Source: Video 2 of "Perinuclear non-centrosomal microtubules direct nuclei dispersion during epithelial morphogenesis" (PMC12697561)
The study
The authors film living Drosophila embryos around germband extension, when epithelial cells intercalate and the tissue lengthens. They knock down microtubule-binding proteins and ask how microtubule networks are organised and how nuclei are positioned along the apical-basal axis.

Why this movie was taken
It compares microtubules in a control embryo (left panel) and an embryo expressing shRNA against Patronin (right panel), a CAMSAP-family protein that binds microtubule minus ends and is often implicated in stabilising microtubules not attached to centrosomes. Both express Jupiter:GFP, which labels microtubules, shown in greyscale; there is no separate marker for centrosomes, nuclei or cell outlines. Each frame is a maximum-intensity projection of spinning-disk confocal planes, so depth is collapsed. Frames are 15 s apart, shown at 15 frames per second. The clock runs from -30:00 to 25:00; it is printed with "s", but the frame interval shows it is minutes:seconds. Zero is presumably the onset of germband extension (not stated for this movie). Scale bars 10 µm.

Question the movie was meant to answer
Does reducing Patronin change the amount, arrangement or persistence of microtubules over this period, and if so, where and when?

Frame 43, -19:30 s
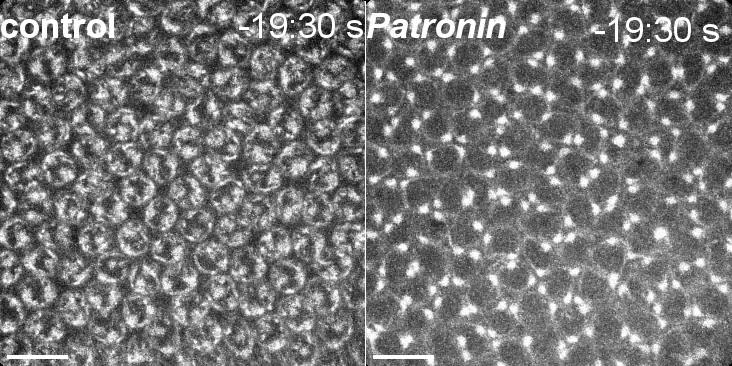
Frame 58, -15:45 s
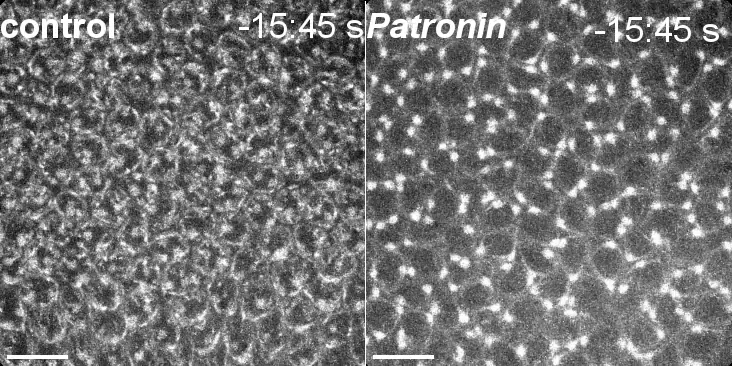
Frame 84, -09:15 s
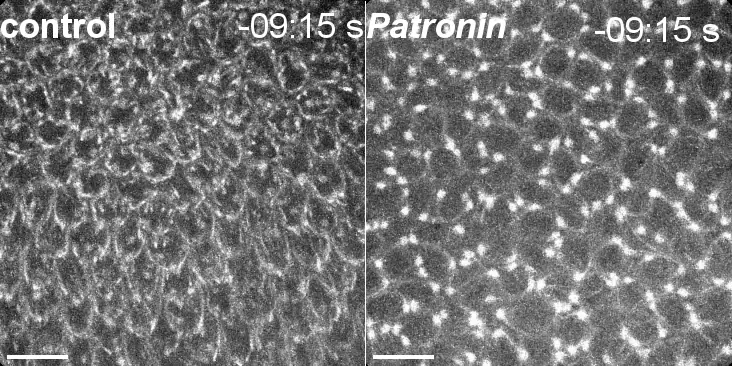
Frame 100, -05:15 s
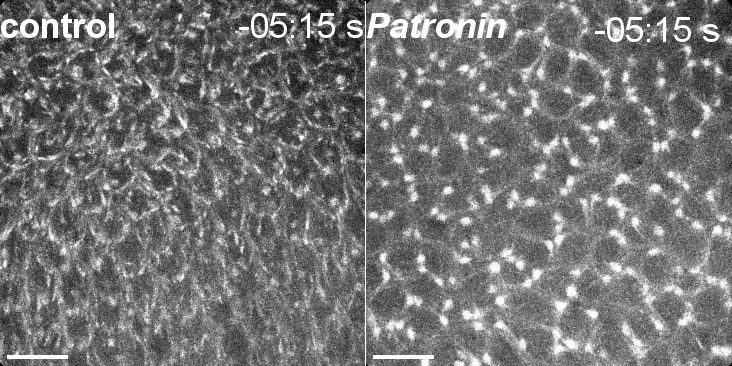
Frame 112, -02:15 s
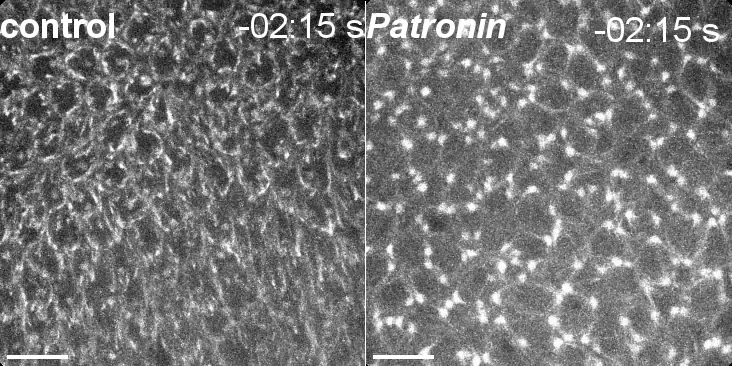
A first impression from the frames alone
Centrosome-like foci lie beside nuclei in the knockdown, but the brightest control patches lie inside the perinuclear ring. Seen: around -19:30 many control rings enclose bright Jupiter patches, as if the centrosomal array sits above the nucleus. In the knockdown, foci lie mostly on the rims or in the gaps between discs, and by -19:30 to -05:15 they gather into pairs, strings and small clusters at those gaps. Inference: without a dense apical array the nucleus may rise between its centrosomes and push them toward cell corners, or the centrosomes may lose their attachment above the nucleus. This would tie microtubule loss to nuclear position through centrosome-nucleus geometry, which the notes do not consider. Projection could create part of it, since a focus above a disc should still appear inside the disc.

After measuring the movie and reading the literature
Bright foci shift beside nuclei in Patronin knockdown
In one fly embryo with reduced Patronin, bright microtubule spots that are probably centrosomes started just inside the edges of the dark nuclear discs and within about ten minutes lay mostly at the edges or between them; whether a normal embryo differs could not be settled from this movie.

The control contrast is the weak part, so it comes first. No centriole or nuclear marker, no depth and only one control embryo are available (all three control panels match). Control had to be scored by rings and knockdown by discs. In the one test applied to both panels, late control discs also lacked central spots more often than chance, though less reliably because fibres add spots.

What is seen is in one Patronin-knockdown embryo. Its bright Jupiter foci, about two per dark disc and probably centrosomes, avoid the discs: 5-10% of 161-176 foci lie within 1.8 µm of a disc centre at frames 41-113, against 25-31% of random points. Painted foci inside discs were recovered at 0.71-0.86 from frame 25 on, so projection does not hide them.

This state develops, which the first reader missed. Foci within 2 µm of a disc centre fall from 45% at -30:00 to 15% at -19:30 and 11% at -12:00. Tracked from frame 2 to 43, foci move outward: 1.97 to 2.62 µm (n=118) or, with conservative assignment, 2.15 to 2.39 µm (n=104). The 21 foci that ended near a centre had moved inward, and after frame 43 the two assignments disagree, so no later shift is shown. Disc rims widen from about 2.7 to 3.3 µm as well, which accounts for part of the change. Foci lose even spacing but do not truly cluster.

In control, patches sit just within the ring outline, rarely at its centre (0-3 of 148-167), and ring arcs contaminate the count. Early knockdown foci have a similar relation to the rim. CLASP knockdown shows the off-disc pattern from its first frame in one more embryo.

The source's stills with a nuclear marker favour a real difference: control dots over several nuclei, Patronin and CLASP dots around nuclei. They were not counted and are used there for intensity. Its text reports nuclei entering the apical zone and detached microtubules. An earlier paper describes centrosomes in an apical nuclear notch. No measured centrosome offset was found in what was read; Fig. S2 was not viewed.

The most likely reading is that the nucleus rises or widens past its centrosomes when non-centrosomal microtubules are lost. Cause and mechanism are untested: detachment, or a shift control also makes, remain open. Only about 7.5% of nuclei are in the top 2 µm at 0 min, so entry into that zone cannot explain all of it. Left as new is the early time course, in one embryo. Centriole and nuclear-envelope xz imaging from -35 to -10 min, in several embryos per genotype, would decide.

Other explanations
1. Loss of centrosome-nucleus attachment. For: perinuclear MT bundles reported detached in Patronin embryos. Against: foci hug rims and disc widening explains part of the shift. Not separable without depth. 0.25.
2. Stage or depth mismatch, or a normal shift that control also makes. For: knockdown at -30 resembles control rings at -19:30, and late control discs also score below chance. Against: Fig. 2D shows the difference with a nuclear marker, but is one uncounted still per genotype. 0.25.
3. Projection or detection artefact. Against: painted inside foci are recovered from frame 25 on and random foci score 0.28-0.32 against 0.07-0.11 real; focus number stays near 170 to frame 105. Weak point: frame 1 detection. 0.05.
4. Control patches are ring arcs rather than centrosomes. Partly true of the patch count (a check overlay); untested for the rest.

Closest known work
Nearest opened: PMC12697561 (source). Same movie and stills; reports nuclear rise and centrosomal MT enrichment. Left as new: the measured focus-to-disc offset and its timing, in one embryo.
PMC11450824 (de Leeuw 2024, opened, passages): germband centrosomes are tightly associated with nuclei, often in an apical notch; colchicine leaves nuclei crowded in one apical plane. The passages read give no centrosome displacement; its figures were not viewed.
PMC3154958 (not opened; opening of abstract): PP2A-Twins and Polo in centrosome attachment to nuclei in early Drosophila embryos; other stage and pathway.
PMC8253823 (not opened; abstract opening): salivary placode non-centrosomal array; different question.

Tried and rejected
Late-control central-spot test: came out against a clean genotype difference and is contaminated by fibres. Duplicated frames: none. Detection bias: synthetic foci, weak at frame 1. Selection bias in tracking: end assignment shrinks the gain from 0.65 to 0.24 µm for frames 2 to 43 and reverses it for 43 to 70. Videos 1 and 3 as independent controls: same embryo. A chance level for the <2 µm fractions was not computed; the <1.8 µm values have one.

